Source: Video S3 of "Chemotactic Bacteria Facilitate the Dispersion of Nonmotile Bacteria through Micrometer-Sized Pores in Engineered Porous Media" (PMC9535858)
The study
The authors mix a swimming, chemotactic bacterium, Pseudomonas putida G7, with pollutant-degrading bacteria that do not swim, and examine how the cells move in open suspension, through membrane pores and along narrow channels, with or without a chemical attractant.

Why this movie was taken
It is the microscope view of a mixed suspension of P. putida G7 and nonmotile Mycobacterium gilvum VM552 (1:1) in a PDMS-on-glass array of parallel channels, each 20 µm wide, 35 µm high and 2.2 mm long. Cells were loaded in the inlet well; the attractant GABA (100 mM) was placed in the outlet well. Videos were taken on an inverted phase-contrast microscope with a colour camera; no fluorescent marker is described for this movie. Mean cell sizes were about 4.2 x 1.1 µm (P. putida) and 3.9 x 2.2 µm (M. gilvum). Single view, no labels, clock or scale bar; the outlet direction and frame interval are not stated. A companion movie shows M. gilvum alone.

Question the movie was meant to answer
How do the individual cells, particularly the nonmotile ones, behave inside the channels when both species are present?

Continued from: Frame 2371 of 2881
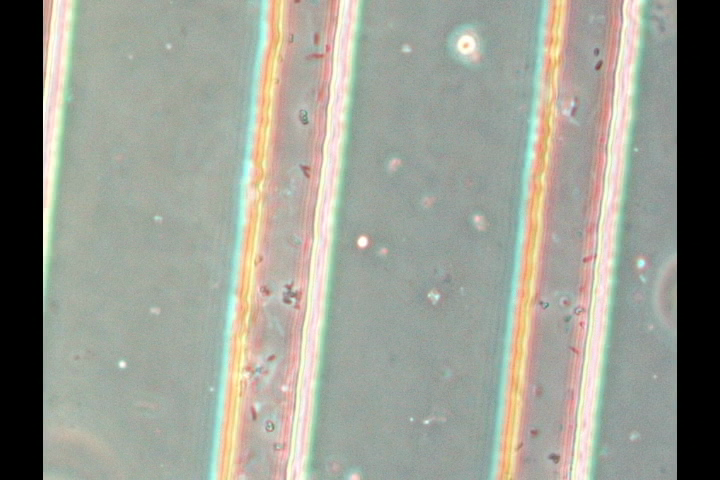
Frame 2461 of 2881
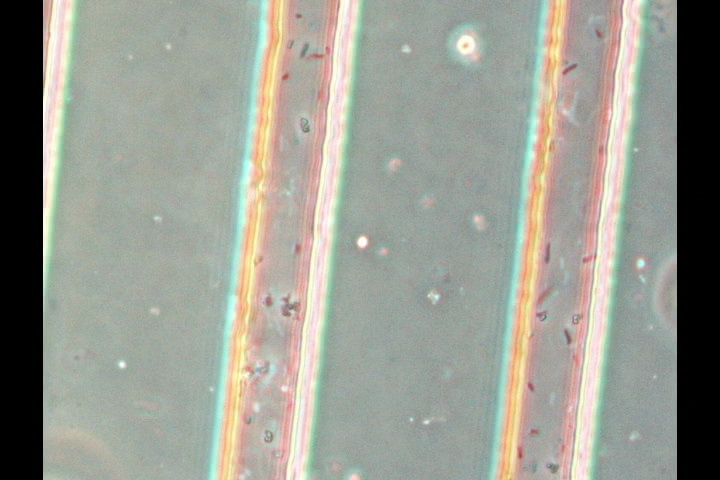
The upstream-moving body beside the large clump now drifts with it: both advance about 3-4 µm downstream, much like the compact bodies elsewhere. If *P. putida* powered its earlier climb, the propulsion has stopped or detached, and no swimmer resolves as its carrier, so transport remains unproven.

Around these slow cells, swimmers travel far. In the other channel one slender rod, probably *P. putida*, runs downstream for about 45 µm at steady speed, over ten times the drift of the compact bodies. Downstream of the large clump, another climbs about 12 µm against the flow to pale wall-side material, then fades, probably changing depth. From the V-shaped meeting, a rod edges upstream toward a compact body, which still gains about 3 µm downstream, so it is not pushed back.

The two dark bodies seen near the other channel's upstream end have both left that place. At least one was probably a swimmer, which weakens the idea of a separating *M. gilvum* pair.

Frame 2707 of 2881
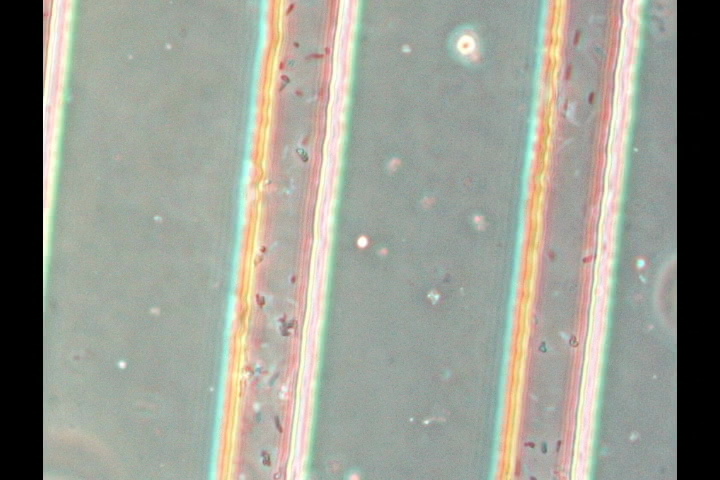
The weak flow still carries the nonmotile-looking cells, while the V-shaped pair that once climbed upstream climbs again. It slips 2-3 µm toward the wall early on, then turns and steps about 3 µm upstream over roughly 40 frames (near 2496-2536), showing a third rod-like arm for part of that time, and afterwards creeps back about as far, ending with almost no net advance. Other bodies in this channel keep drifting downstream during the step, so the flow did not reverse. Propulsion by a swimmer attached to the pair is the most natural reading, and the third arm could be that swimmer, though a turn in depth could also bring an arm into view.

The large clump, plausibly M. gilvum, gains about 6 µm, but most of it before about frame 2550; after that it creeps at less than half its earlier speed, perhaps held by the wall or floor. Compact bodies in both channels cover 7-9 µm. In the other channel, the slender rods crowded around two of them, probably P. putida, soon disperse, yet the bodies keep their pace. Rods also pass close to a mid-channel compact body and the large clump without a visible jump, while attached rods stay fixed.

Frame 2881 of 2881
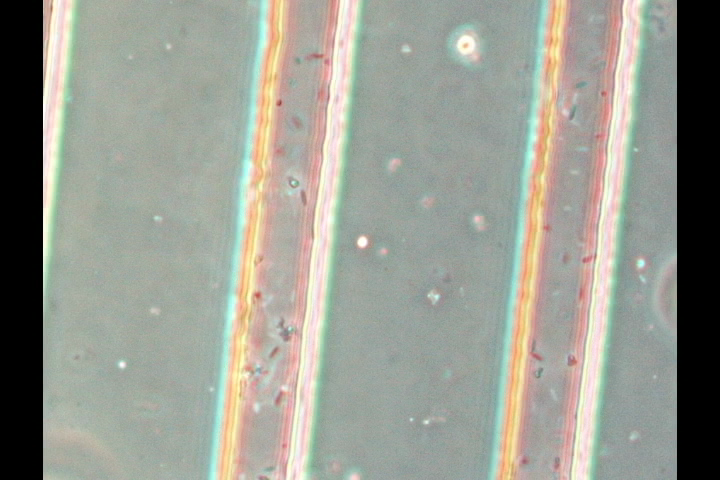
The large clump, plausibly M. gilvum, nearly stops, although the weak flow persists. It advances only 1-2 µm, whereas the compact body upstream of it gains 8-9 µm and two in the other channel gain 5-8 µm. Its members keep their arrangement while part of the clump fades and a bright spot appears late on, as when it tilts out of focus or a cell lies over it at another depth, so there is no sign that it breaks up. Adhesion to the nearby wall or another surface is the likeliest brake.

The V-shaped pair opposite the clump, near the other wall, creeps about 3 µm downstream, then turns and climbs 4-5 µm upstream from about frame 2846 to the end. It stays in view throughout, so no passing swimmer has been mistaken for it, and other drifting bodies in the channel do not reverse. Repeated climbs of this kind strengthen the case for propulsion by an attached P. putida, although no carrier resolves.

A slender rod, probably P. putida, overtakes the compact body upstream of the clump. That body's last advance is slightly longer, possibly fluid drag from the swimmer, but within uneven drift. In the other channel a rod lies just behind a compact body, with no clear speed-up.

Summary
Three kinds of motion share these channels: slow one-way drift, active swimming, and short kicks that swimmers give to nonmotile-looking bodies. Compact bodies and clumps, plausibly M. gilvum, drift the same way in both channels. The large clump covers roughly 80-95 µm between frames 1 and 2881 (scaled from the 20 µm channel width, so uncertain by about 15%), fairly steadily until about frame 2540. Weak bulk flow explains this best: bodies near walls often lag, and in the companion movie, where no swimmers are visible, a body along a channel wall also drifts steadily inward from the well, at roughly 40% of the clump's speed if frame rates match.

Slender rods, probably P. putida, swim both ways along the channels, typically about ten times faster than the drift. They hover, reverse and climb upstream (frames 1783-1837, 2353-2461).

Several encounters displace the target by 1-4 µm within 15-30 frames while neighbours keep their pace: a compact body at about frames 61-91, 300-335, 950-966 and 1130-1160, one pushed by two rods at 2151-2181, and the large clump, dragged about 2 µm upstream at 2286-2301 before it springs back. Many other contacts move nothing. The V-shaped pair drifts until about frame 1690, stalls beside fixed material until about 2250, then climbs about 8 µm upstream by 2350, with further climbs at 2496-2536 and 2846-2881.

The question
The movie answers much of it. Nonmotile-looking cells drift in a shared direction, rotate, lag or stall near surfaces, and are jostled by swimmers. The kicks are seen directly, as local steps timed to contact or close passage. They are brief: for the compact body followed through frames 1-2200, the clearest ones coincide with about a fifth of its roughly 70 µm advance, and some partly cancel. Sustained towing is not shown, though the V-shaped pair is a strong candidate. The companion movie shows that drift can occur without swimmers, and its channels hold very few cells. It views the channel mouths and has only one clear drifting channel body, so it cannot say how much swimmers add to the drift or whether they help M. gilvum enter. Species identity rests on shape, and the GABA direction and real times are unknown, so chemotaxis cannot be judged.

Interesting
1. The V-shaped pair, after drifting passively for some 1,700 frames, climbs upstream three times while turning (2250-2350, 2496-2536, 2846-2881). A P. putida cell attached to nonmotile M. gilvum would explain this; transport of nonmotile cells by attachment to swimmers' flagella is known for Streptomyces spores (PMC8397704). I am confident of the climbs and of the pair's identity, not of the carrier. Labelling each species, imaging flagella and using nonflagellated P. putida would decide.

2. A swimmer's passage can send a body first with the swimmer and then back (about 300-335 and 2286-2311). Contact or drag followed by the backward wash of a pushing flagellar bundle would give this sequence; P. putida is known to push, pull or swim with its bundle wrapped (PMC5711944), so the kick might depend on the mode. The displacement is well supported, the mechanism is a guess. Tracer beads and faster imaging of flagella would test it.

3. Bodies slow at surfaces and sometimes resume (1663-1783), and the large clump slows from about frame 2540 and nearly stops without breaking up. Brief adhesion may set how far M. gilvum spreads, and swimmers might free held cells. I am moderately confident of the slowing but not of its cause, since depth is unresolved. Nonstick coatings and three-dimensional tracking would separate adhesion from slow near-wall fluid.

